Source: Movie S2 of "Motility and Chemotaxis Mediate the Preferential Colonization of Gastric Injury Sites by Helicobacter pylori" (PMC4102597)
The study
The authors ask how Helicobacter pylori behaves near injured stomach lining in living mice, and what part bacterial motility and chemotaxis play. One injury model is a microscopic lesion: a two-photon laser kills about 3-5 gastric surface epithelial cells in the exposed corpus mucosa of an anaesthetised mouse.

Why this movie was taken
It is a control without bacteria, used to examine the physical environment of the lumen at the injury site. Fluorescent beads (1.0 µm, non-living) were added to the fluid bathing the mucosa, and photodamage was then imposed. Single panel: red is confocal reflectance from gastric tissue (left); the dark area to the right is the lumen. Coloured spheres mark beads tracked with Imaris software and each line is the track of one bead. Sphere and line colours show X position in the image (violet/blue = left, red = right; colour bar 149.983 to 382.767), not bead type. The damage site is not labelled in the frames seen. Tracking covers 3 min in 25 frames; no clock is printed. Scale bar 40 µm.

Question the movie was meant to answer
How, if at all, do passive particles in the lumen move after the epithelium is damaged?

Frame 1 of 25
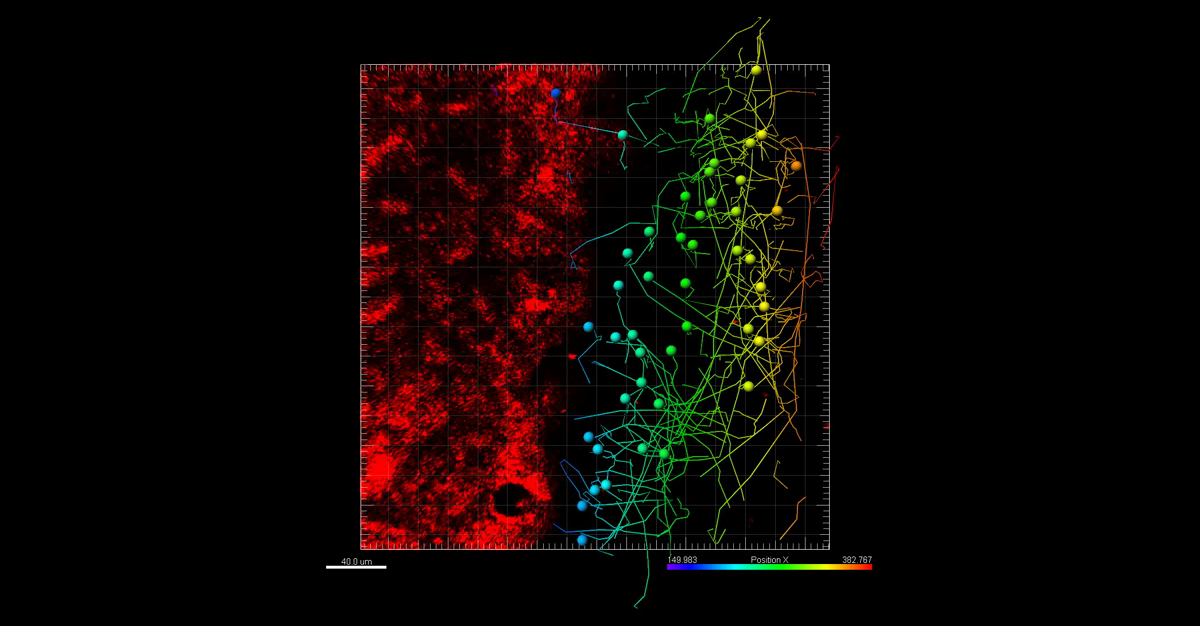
The corpus mucosa of a living mouse faces its lumen here, and the reflecting tissue is a surface epithelium that normally secretes mucus and bicarbonate, keeping a gel with a near-neutral pH gradient between its cells and gastric acid. The round dark opening near the surface is probably a gastric pit cut across; neither it nor the shallow notch in the tissue edge can be assigned to the laser lesion, which is unmarked. When a few surface cells die, neighbours normally close the gap, while leaked contents, secretion or tissue movement could alter the adjacent fluid. The 1 µm beads, about bacterial size, cannot swim or sense chemicals, so they test whether the fluid alone would carry particles to the wound.

At the start, the beads are dispersed along the lumen, with no single cluster against the epithelium. Most sit tens of micrometres off the tissue, a gap that mucus could maintain, though mucus is not labelled. The tracks already drawn appear to cover the whole recording, so they preview later motion. Many run much farther than diffusion of such beads should allow in 3 min, suggesting stirring by flow or tissue motion, although tracking mislinks could contribute. Their varied directions show no obvious common target.

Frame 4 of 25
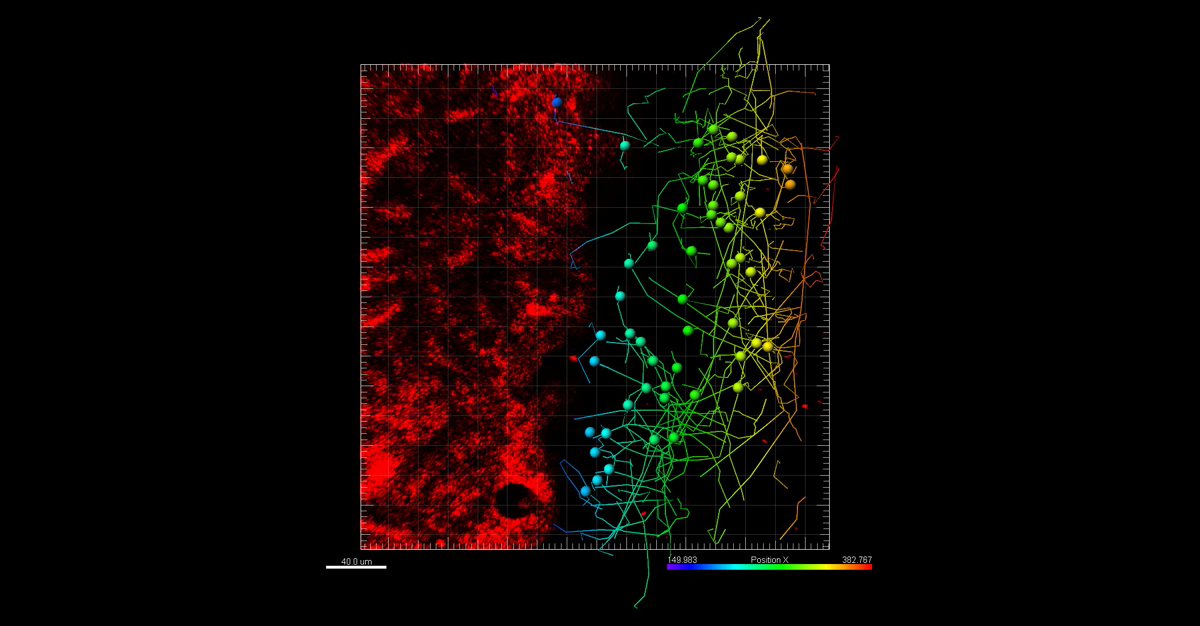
The fluid or gel just above the epithelium is being displaced, and the beads ride with it instead of jittering independently. Neighbouring beads near the surface shift together: those above the tissue notch drift about 7–10 µm downward along the mucosa in roughly 22 s, while a group near the pit drifts up by a similar distance, so the two converge toward the stretch between. This bears on my earlier reading: over this interval the motion is more ordered than the full set of tracks suggested.

The upper mucosa slides down by several micrometres too, while the pit hardly moves, so tissue deformation probably explains much of the upper drift. It cannot explain the pit-side beads, which move against nearly stationary tissue and point to local flow or mucus movement.

No beads accumulate on the epithelium, and one near the notch moves a little farther into the lumen. The unmarked lesion leaves its relation to this convergence open.

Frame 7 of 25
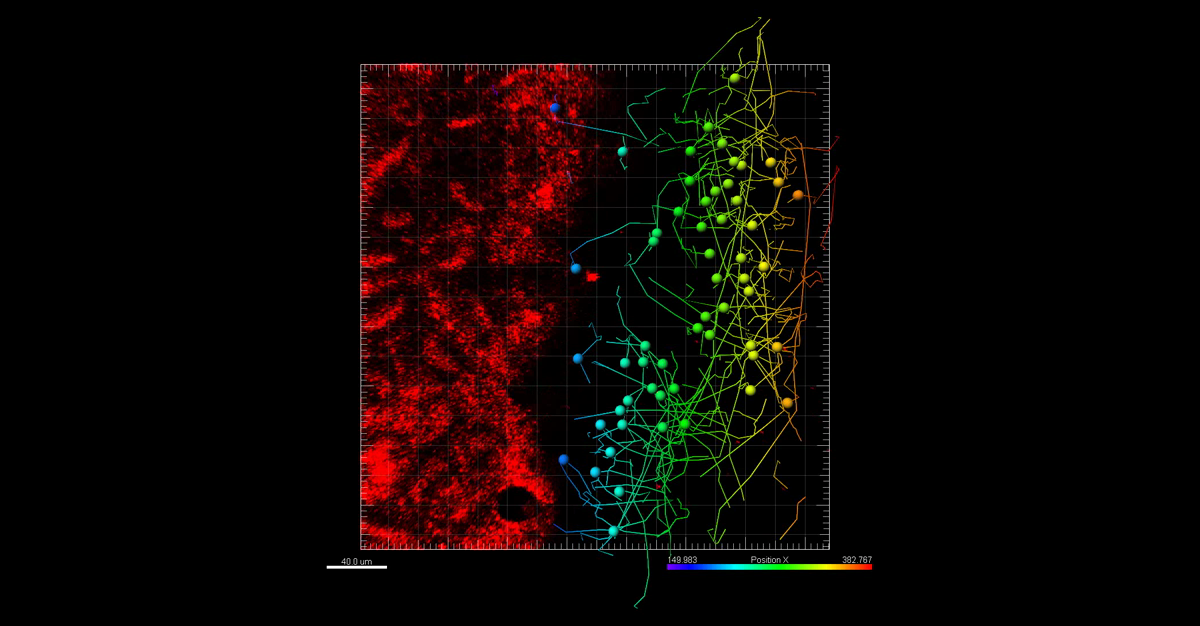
Fluid or gel is pushed away from one stretch of the upper mucosa, midway between its upper end and the notch. A band of tissue there, already dimmer than its neighbours at the start, darkens further, and the edge on both sides of it draws back by roughly 15 µm, mostly in the last step. One frame earlier, about 36 s in, a reflecting body some 11 µm across appears just outside the surface, where it now remains, smaller. It is about the size of one cell, so probably a shed cell or ejected debris. In photodamaged gastric organoids the dead cell is likewise expelled into the lumen, as neighbours close over it within 15–20 min (PMC7061093). This makes it a candidate lesion site, though tissue leaving the focal plane could also darken it.

Facing beads then spread apart: one retreats outward and upward, another travels about 35 µm down and outward, and three farther into the lumen shift outward by roughly 10–15 µm. Expelled material or deforming tissue could drive this.

The upper mucosa still slides down relative to the pit, but the earlier upward drift of the pit-side beads does not persist as a group. One bead there and another near the notch move over 20 µm toward tissue, while a second notch bead moves outward. This looks like local stirring, without passive accumulation at the surface.

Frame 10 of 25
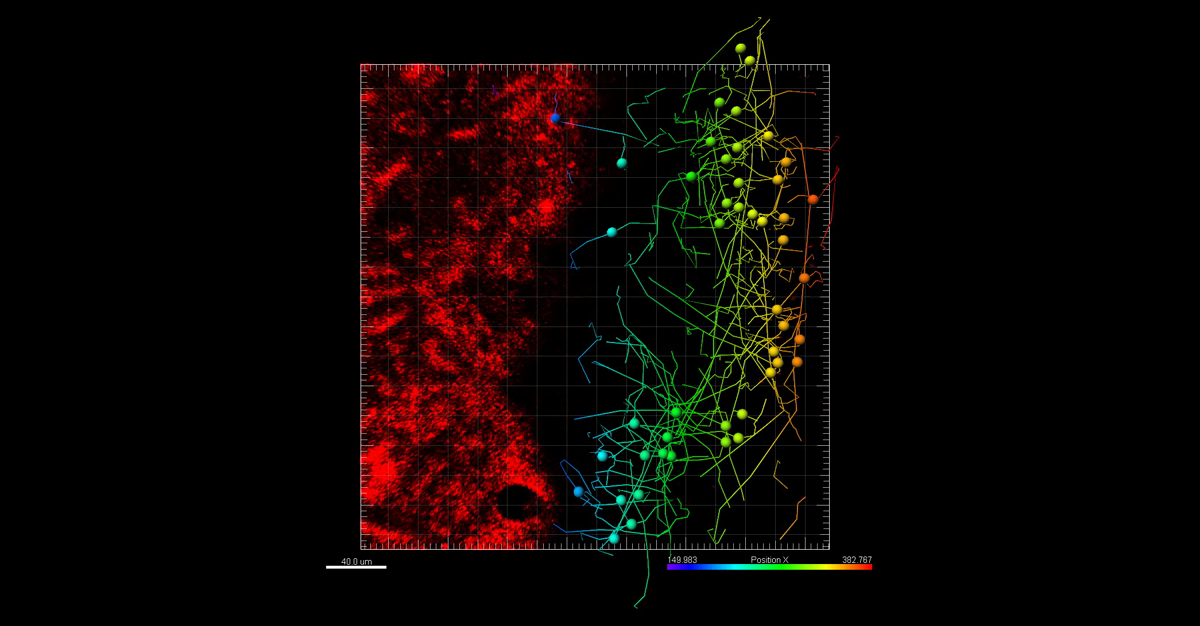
Fluid or gel is now being driven outward from the candidate lesion site in a broad fan, so my "local stirring" reading gives way to a coherent flow. In about 22 s, the bead facing the dark band travels roughly 35 µm outward and upward. Mid-lumen beads opposite shift tens of micrometres outward, leaving a wide bead-poor zone. Beads above spread up and out, those by the notch go down and out, and the pit-side bead that had approached the tissue turns back.

The mucosa changes most at the same place: the dark band nearly loses its reflectance, and the edge beside and below it recedes a further 15–30 µm, leaving it roughly 30–45 µm back from its early position at the deepest point. Structures just behind it hardly move inward while deeper tissue brightens, so bulk retraction is unlikely. Cells may have been lost, but edge change along about 100 µm is wider than 3–5 cells would normally span, so tissue tilting out of focus probably adds to it. The reflecting body is gone within one frame, perhaps swept off or out of focus.

Leaking interstitial fluid, discharged mucus or tissue deformation could drive the flow. Two beads at the upper mucosa instead slide about 7 µm down with the tissue, so they are probably held in adherent mucus. Passive particles are being cleared from the site.

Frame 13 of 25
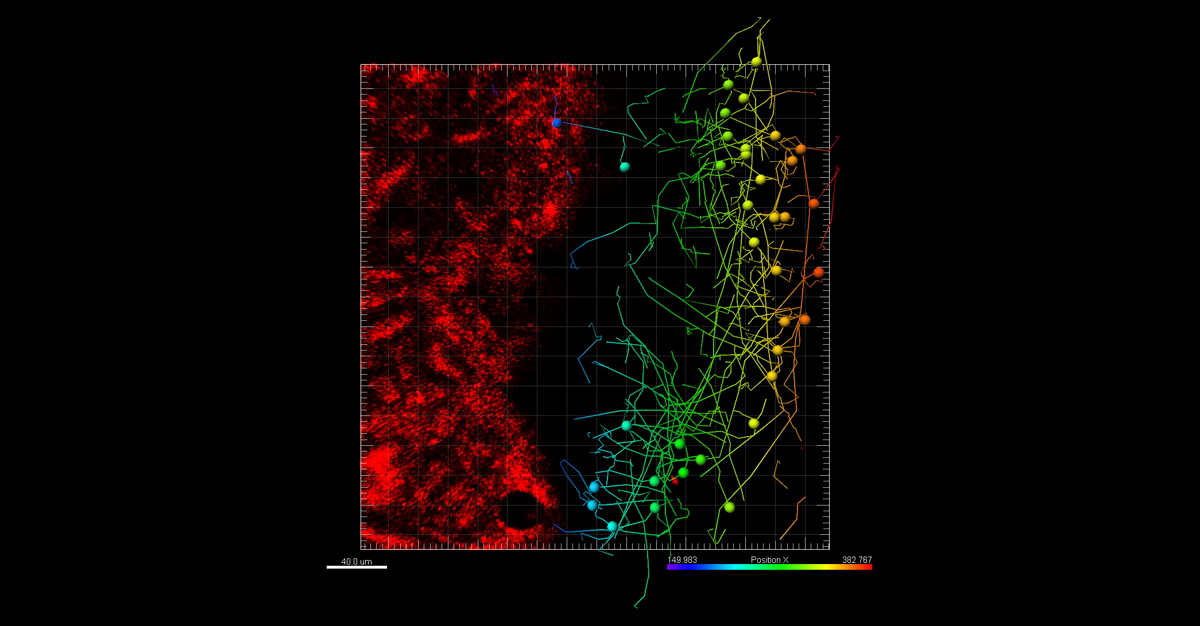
The outward push of lumen fluid or gel has slowed but not reversed, leaving the space opposite the candidate lesion almost empty of tracked beads. The bead that faced the dark band moves about 25–30 µm farther outward in roughly 15 s, then drops out of the tracked set, possibly by leaving the optical section. Most mid-lumen beads, carried tens of micrometres earlier, now shift only about 10 µm or less. A brief expulsion dissipating into a larger fluid volume would fit, as would fading leakage or secretion.

Near the notch, several beads still spread downward and outward. The pit-side bead goes the same way, but the pit itself descends about 6 µm and the upper mucosa about 3 µm, so tissue motion probably contributes. The two upper-mucosa beads again track their tissue, supporting adherent mucus.

The mucosal edge remains recessed, with no clear sign of closure. Nothing draws passive particles back to the site; accumulation there would require something other than this flow.

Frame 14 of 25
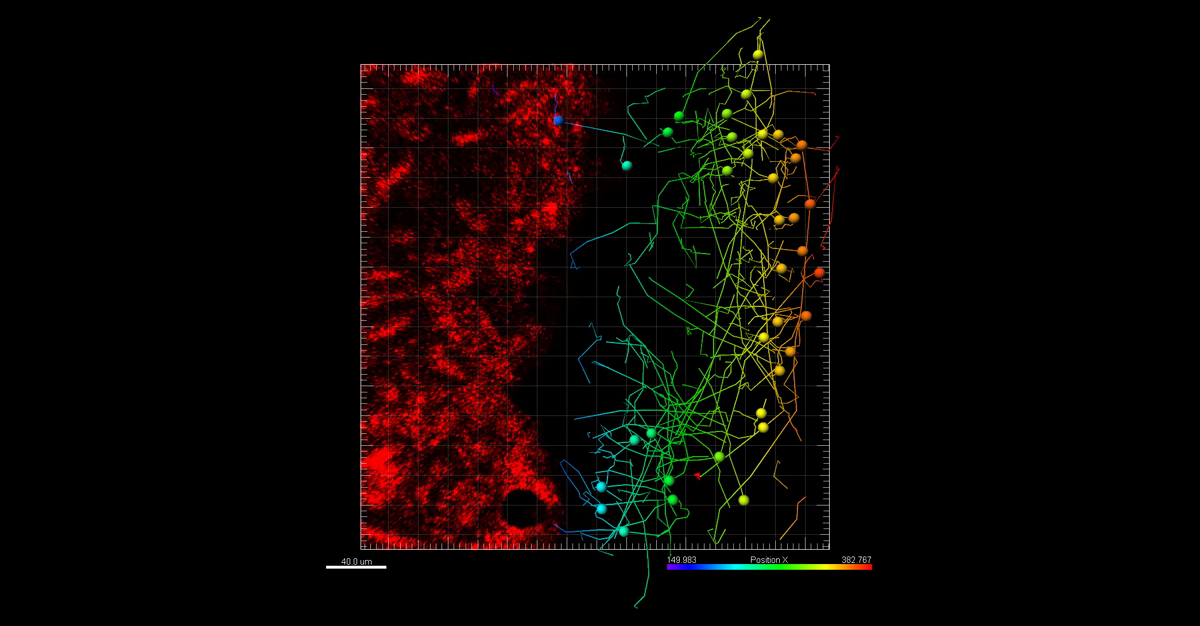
The outward displacement now extends to the lumen beside the pit, so the slowing I described was not uniform. In about 7 s, the pit-side beads all shift outward: those nearest the mucosa by roughly 5–8 µm, and those farther off by about 10–13 µm. A reflecting fragment among them, probably debris, goes the same way by some 16 µm, so tracking mislinks cannot explain the drift.

The pit itself moves outward by only about 1 µm, so tissue motion accounts for little of this. A moving wall would carry the nearest fluid most, whereas here the shift grows with distance from the surface; that fits flow slowed beside the mucosa, by friction at the surface or by mucus.

Mid-lumen beads mostly creep outward by up to about 8 µm, while the upper mucosa barely moves. Two beads newly tracked off the upper mucosa probably entered the optical section. The space opposite the candidate lesion stays empty, and its edge shows no clear closure.

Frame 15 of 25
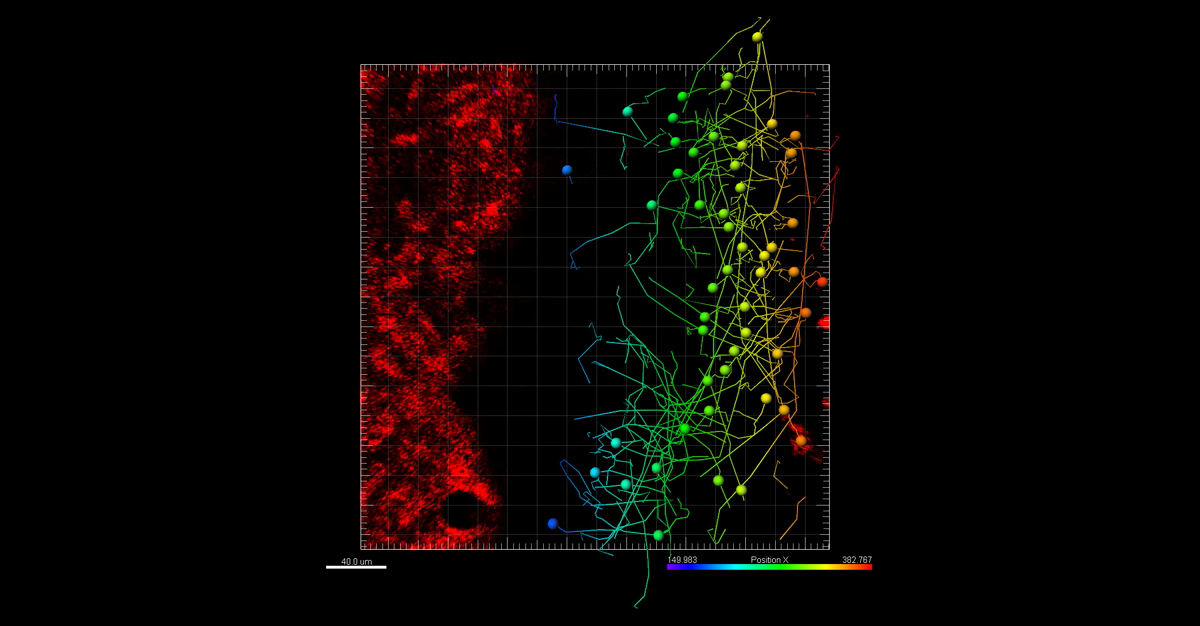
The mucosa and most of the lumen are displaced as one, so this is not a return of passive particles to the wound. Within about 7 s the pit, the notch and the upper mucosa all shift about 39 µm straight away from the lumen, with scarcely 1 µm of lengthwise movement and little change in shape. Mid-lumen and upper beads shift almost equally, keeping their distance from the candidate lesion's edge. A repositioned imaging field explains this most simply, though a movement of the animal is possible; a local contraction or current would not displace tissue and distant fluid alike.

Beads deepest in the lumen and the reflecting fragments there come in from lumen previously outside the field, so they are not new arrivals at the injury. Beads beside the notch and pit cannot be matched reliably across the jump, so their own drift is unknown for this step.

The site remains recessed and clear of beads. I should correct my first note: this whole-field jump lengthens many tracks and may misjoin some, so track length overstates stirring.

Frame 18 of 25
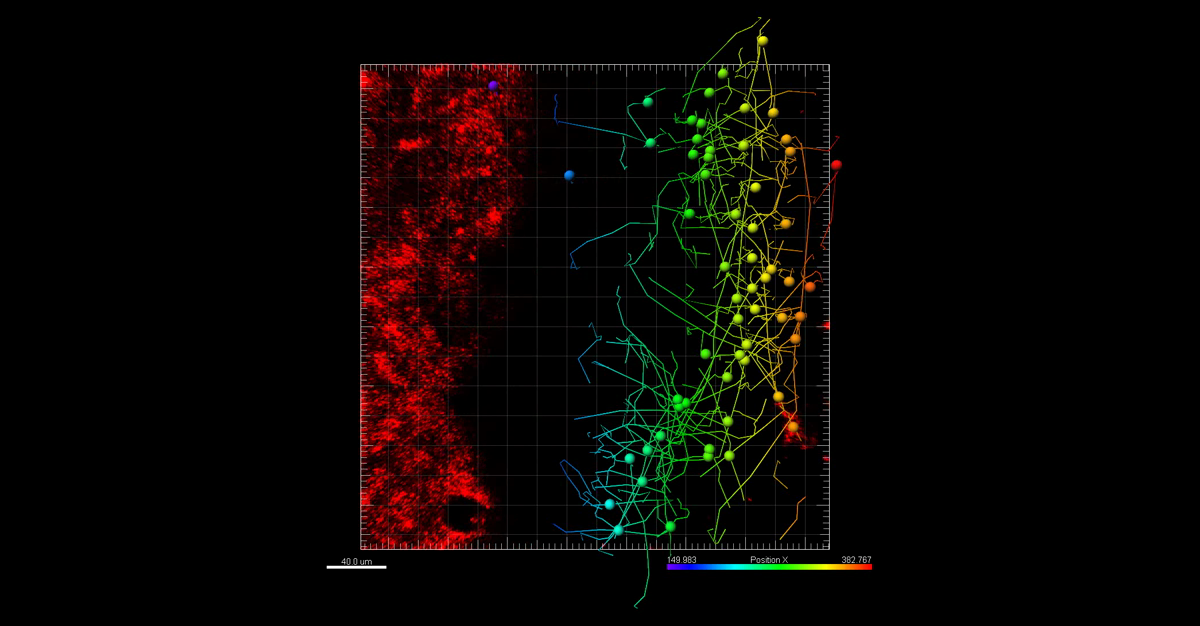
Fluid or gel beside the tissue keeps moving outward, now against a nearly stationary mucosa, which rules out wall motion as its direct carrier. The pit stays at the same depth and the mucosa slides only about 3–4 µm down, yet the bead nearest the pit travels roughly 40–45 µm outward in 22 s, while beads off the upper mucosa move about 15–25 µm. Beads deepest in the lumen, with the reflecting fragment, instead drift about 5–8 µm inward, so the population compresses into a narrower band. Outflow meeting a slower bulk fluid, or recirculating, would fit.

The renewed push weakens my idea of one dissipating expulsion; continued leakage or secretion is likelier. The jump shifted the tissue without deforming it, so tissue relaxing afterward is a weaker explanation. The bead by the upper mucosa still slides with its tissue, again suggesting adherent mucus. A trio off the notch and a bead overlying the upper mucosa are newly tracked, so neither shows arrival or entry into tissue. The candidate lesion stays recessed and bead-free.

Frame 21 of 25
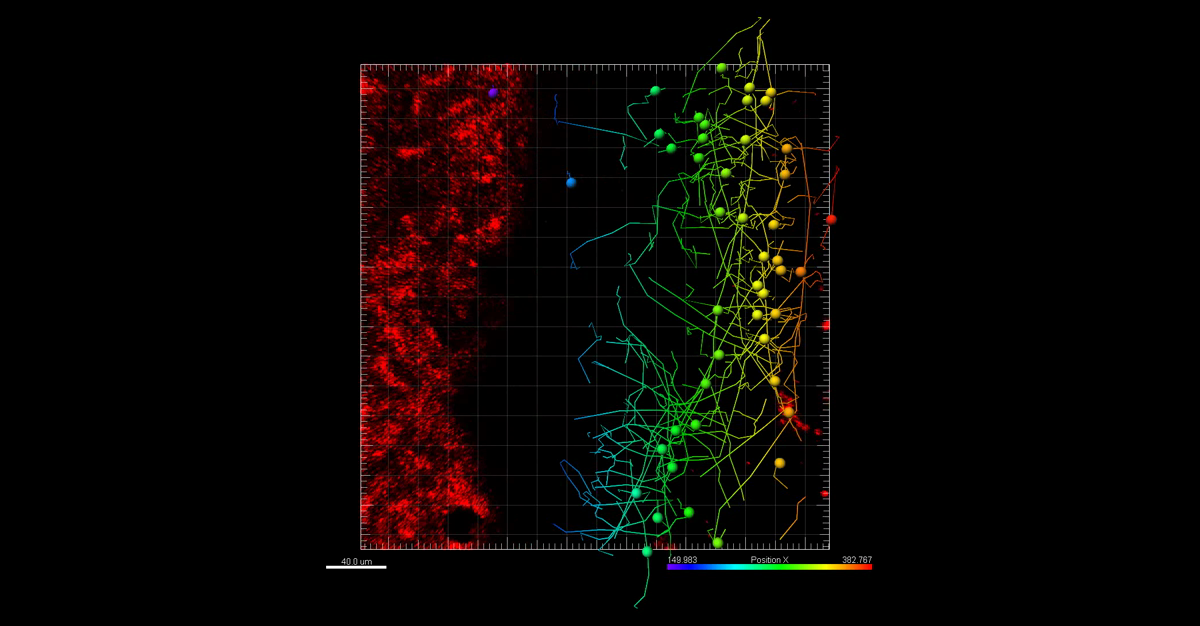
Luminal fluid still carries beads off the mucosa, and beside the pit and notch it also shears lengthwise: the lumen there drifts up while the tissue slips down. Over about 22 s, pit-side beads move roughly 13–26 µm outward and 8–9 µm up, and a bead off the upper mucosa travels about 21 µm outward. They advance progressively, whereas pit and upper mucosa drop about 5–6 µm, mostly in the last step, so tissue motion cannot be driving them.

The deep reflecting fragment rises about 10 µm with its neighbouring beads, and some mid-lumen beads drift inward, so the band narrows further. The lumen facing the upper mucosa shows no net lengthwise drift, so the upward motion is regional rather than a sliding of the whole lumen. Outflow meeting a moving bulk fluid would fit, but a wider eddy cannot be excluded. The pit-side push leaves gland secretion possible alongside lesion leakage; neither is labelled.

The bead close to the upper mucosa, untracked for two frames, reappears displaced with its tissue, as adherent mucus would predict. The candidate lesion remains recessed and bead-free.

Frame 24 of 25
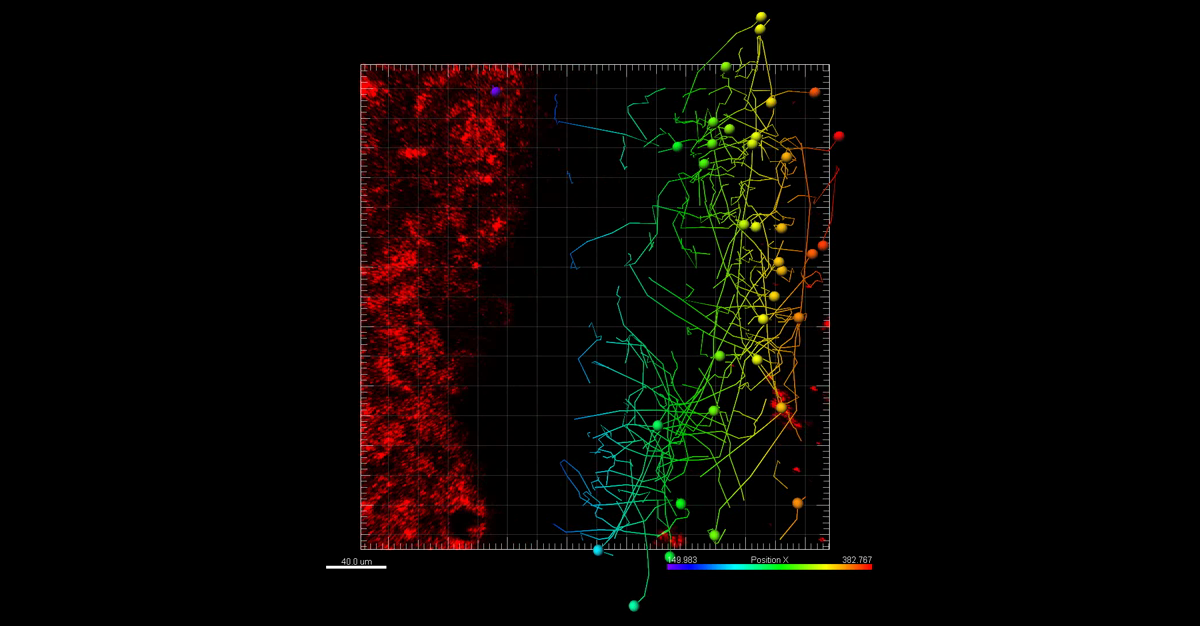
The mucosa and lumen jump about 40 µm along the surface and return, and this is not a new flow set off by the injury. In the frame before this one, the upper four-fifths of the view is displaced upward, tissue and reflecting fragments alike, while the lowest part is already back in place. The same pit is therefore recorded twice, first cut off as a flat slit and then whole; no second pit enters. So abrupt and rigid a step, equal in size to the earlier jump and again along one axis, suggests a repositioned imaging field, though a sudden movement of the animal is possible. Peristalsis or breathing should deform or displace the tissue less uniformly.

Beneath this, outflow weakens without reversing: matched beads off the upper mucosa end only about 4–10 µm farther out, most of it before the jump, and the fragment rises by no more than about 5 µm while drifting inward. The upward drift seen beside the pit is therefore not a steady pattern.

The bead overlying the upper mucosa returns with its tissue, keeping adherent mucus plausible. Other beads drop out, probably as the jump broke tracks, and markers drawn outside the imaged field are unreliable. The candidate lesion, still recessed and bead-free, shows no passive recruitment.

